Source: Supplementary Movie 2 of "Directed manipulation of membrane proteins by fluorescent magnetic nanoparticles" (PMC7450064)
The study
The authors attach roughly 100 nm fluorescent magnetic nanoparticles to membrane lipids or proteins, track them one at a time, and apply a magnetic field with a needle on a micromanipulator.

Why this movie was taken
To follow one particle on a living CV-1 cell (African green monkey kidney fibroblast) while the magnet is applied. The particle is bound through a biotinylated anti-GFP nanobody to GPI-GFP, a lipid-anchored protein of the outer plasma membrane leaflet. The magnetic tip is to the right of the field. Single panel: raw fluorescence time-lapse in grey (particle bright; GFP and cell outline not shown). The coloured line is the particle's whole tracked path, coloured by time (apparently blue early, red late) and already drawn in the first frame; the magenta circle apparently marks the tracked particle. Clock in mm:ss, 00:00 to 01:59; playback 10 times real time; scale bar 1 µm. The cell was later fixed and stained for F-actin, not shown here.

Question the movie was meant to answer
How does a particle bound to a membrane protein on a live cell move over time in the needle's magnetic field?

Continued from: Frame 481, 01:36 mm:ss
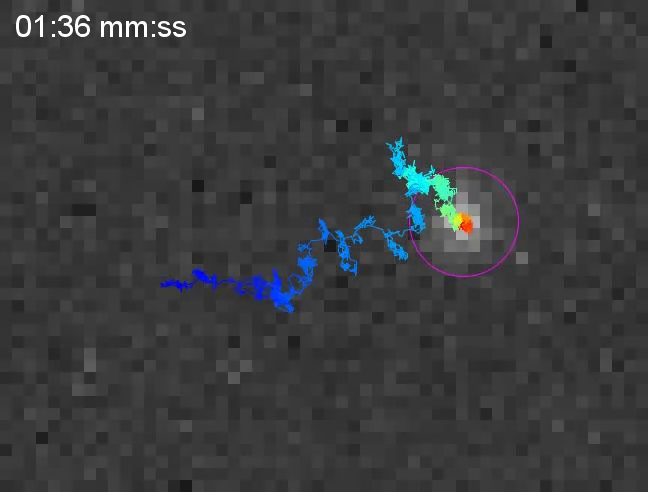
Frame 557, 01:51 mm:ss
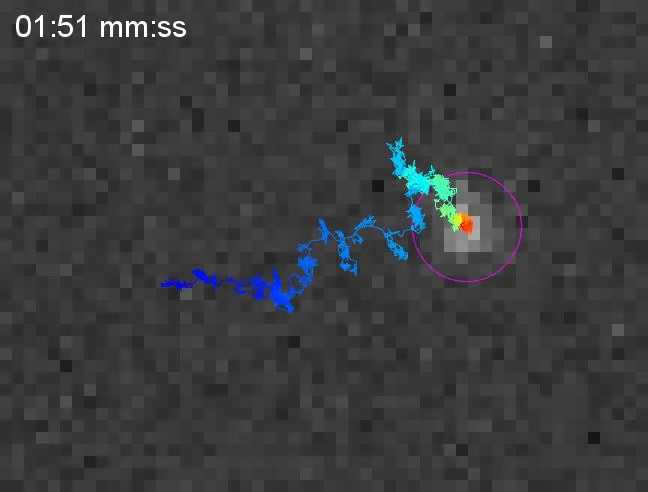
The anchored GPI-GFP stays arrested, taking this hold to about 50 s. Its particle remains within roughly 60 nm for another 15 s, with no hop and no crosswise slide comparable to the earlier ones.

The slow forward creep I suggested at 96 s continues: the particle's mean position gains about 25 nm toward the magnet by 101 s and perhaps 15 nm more by 111 s, about 70 nm since 65-80 s. Over this interval it also edges about 50 nm across the pull. Both shifts are small but exceed the scatter of the averages. A soft attachment yielding to the needle would explain the forward part, but the sideways part fits slow drift of the cortex, cell or stage better, and nothing fixed in the field can exclude stage drift.

A firm hold is therefore likely. If the pull is only tens of femtonewtons, as I guessed earlier, a hold this tight should give by only a few nanometres. Binding to a stationary structure, such as a caveola, a cortex-linked cluster or a sticky surface site, remains my preferred guess, with a very small corral still possible. No directed run suggests transport of an internalised particle.

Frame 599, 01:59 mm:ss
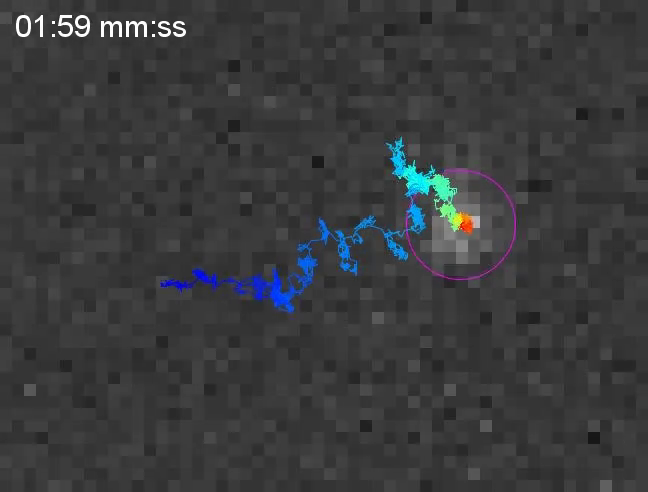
The anchored GPI-GFP ends the movie still held, extending this stay to nearly 60 s. Its particle slips back roughly 45 nm against the pull at about 1:53 to 1:55 and stays near there, with no hop into neighbouring membrane. The step is small, but its persistence for about five seconds hints at a little freedom within a tight corral or loose tether, or at slow drift of the cell or stage. The fallback also removes most support for the needle-driven creep I suggested at 96 s.

Overall, the particle gained about 2.3 µm toward the needle, nearly all in the first 50 s, through dwells, crosswise searches, reversals and quick hops. That fits a weak magnetic bias on diffusion among membrane obstacles, probably cortex-linked pickets, followed by stronger confinement or binding. One particle, with no field-off comparison and no actin shown, cannot prove the bias or identify what stopped it. Matching the path to F-actin after fixation would test the barrier reading, although actin could remodel beforehand.

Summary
GPI-GFP is held in the outer membrane leaflet by its lipid anchor, so a particle bound to it reports diffusion, local obstacles and the needle's pull together. From 0 to 22 s the anchored particle advanced about 1.75 µm toward the magnet (roughly 80 nm/s) in short holds and quick hops. It stayed about five seconds in one patch (6 to 12 s), fell back into it once, then left again by 14 s. It entered a side branch near 17 s and backed out by 18 s. From 22 to 28 s it moved mainly across the pull, explored a side arm until about 33 s, then was held in one patch for over 14 s. A single hop of about 0.3 µm just after 47 s brought it almost to its final distance. After sideways slides at about 56 and 60 s, it remained nearly fixed from about 61 s to 1:59, shifting only by tens of nanometres. Net gain was about 2.3 µm. Weak bias on diffusion among obstacles, then confinement or binding, probably explains this.

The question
The movie answers this partly. It clearly shows how this particle moved: irregularly but overall toward the needle, with pauses, reversals and sideways excursions, then lasting arrest. Relative to time zero, the gain along the pull is about 0.75 µm at 6 s, 1.35 µm at 18 s, 2.2 µm at 50 s and 2.3 µm at 1:59, so nearly all progress came in the first 50 s. The early drift is about three times what unbiased diffusion at the measured mobility would typically give. The movie alone does not prove that the magnet caused the direction, because there is one particle and no field-off period or force reversal. The authors' companion movie supports it: a particle on a lipid bilayer, with no cell cortex, wandered about 2 µm away from the needle's side in 24 s before the magnet, moved about 21 µm toward it in a similar time with the magnet, and went back to mostly undirected wandering afterwards. That particle was pulled along without arrest, so the arrest here probably comes from the cell. Its cause is not shown, because actin, other membrane structures and the cell outline are not visible. The authors' description says the movement correlates with cortical F-actin in a figure not seen here.

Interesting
The anchor repeatedly dwelled, moved across the pull and then hopped (6 to 22 s). This could mean that cortex-linked pickets force detours around barriers. The early dwells are no longer than a weakly biased random walk could give, but large hops are more frequent than such a walk predicts, and the 33 to 47 s hold is longer than nearly all such walks give. I am fairly sure that hold is real confinement, and unsure of its cause. Imaging live F-actin alongside many particles, with the field on, off and reversed and with mild actin disruption, would test this.

The anchor became nearly immobile after about 61 s despite its earlier mobility. Crosslinked GPI-GFP, capture in a caveola or pit, sticking, or a tiny corral could do this. In other cells crosslinked GPI clusters arrest for about half a second and single GPI proteins for a few seconds (PMC5691105), so a stay of nearly a minute needs a more lasting hold. I am confident of the arrest, not the mechanism. Monovalent particles, caveolin or clathrin markers, and stronger or reversed force would help.

The particle's brightness falls by about half by 30 s, while it is in the side arm, partly recovers from 35 to 60 s, and falls to about half again by 1:59, with little change in width. Bleaching alone cannot recover, so changing membrane height, uneven illumination or focus probably contributes; uptake is possible late on. My confidence is low. Stationary reference particles, 3D tracking and an extracellular quencher would distinguish these.

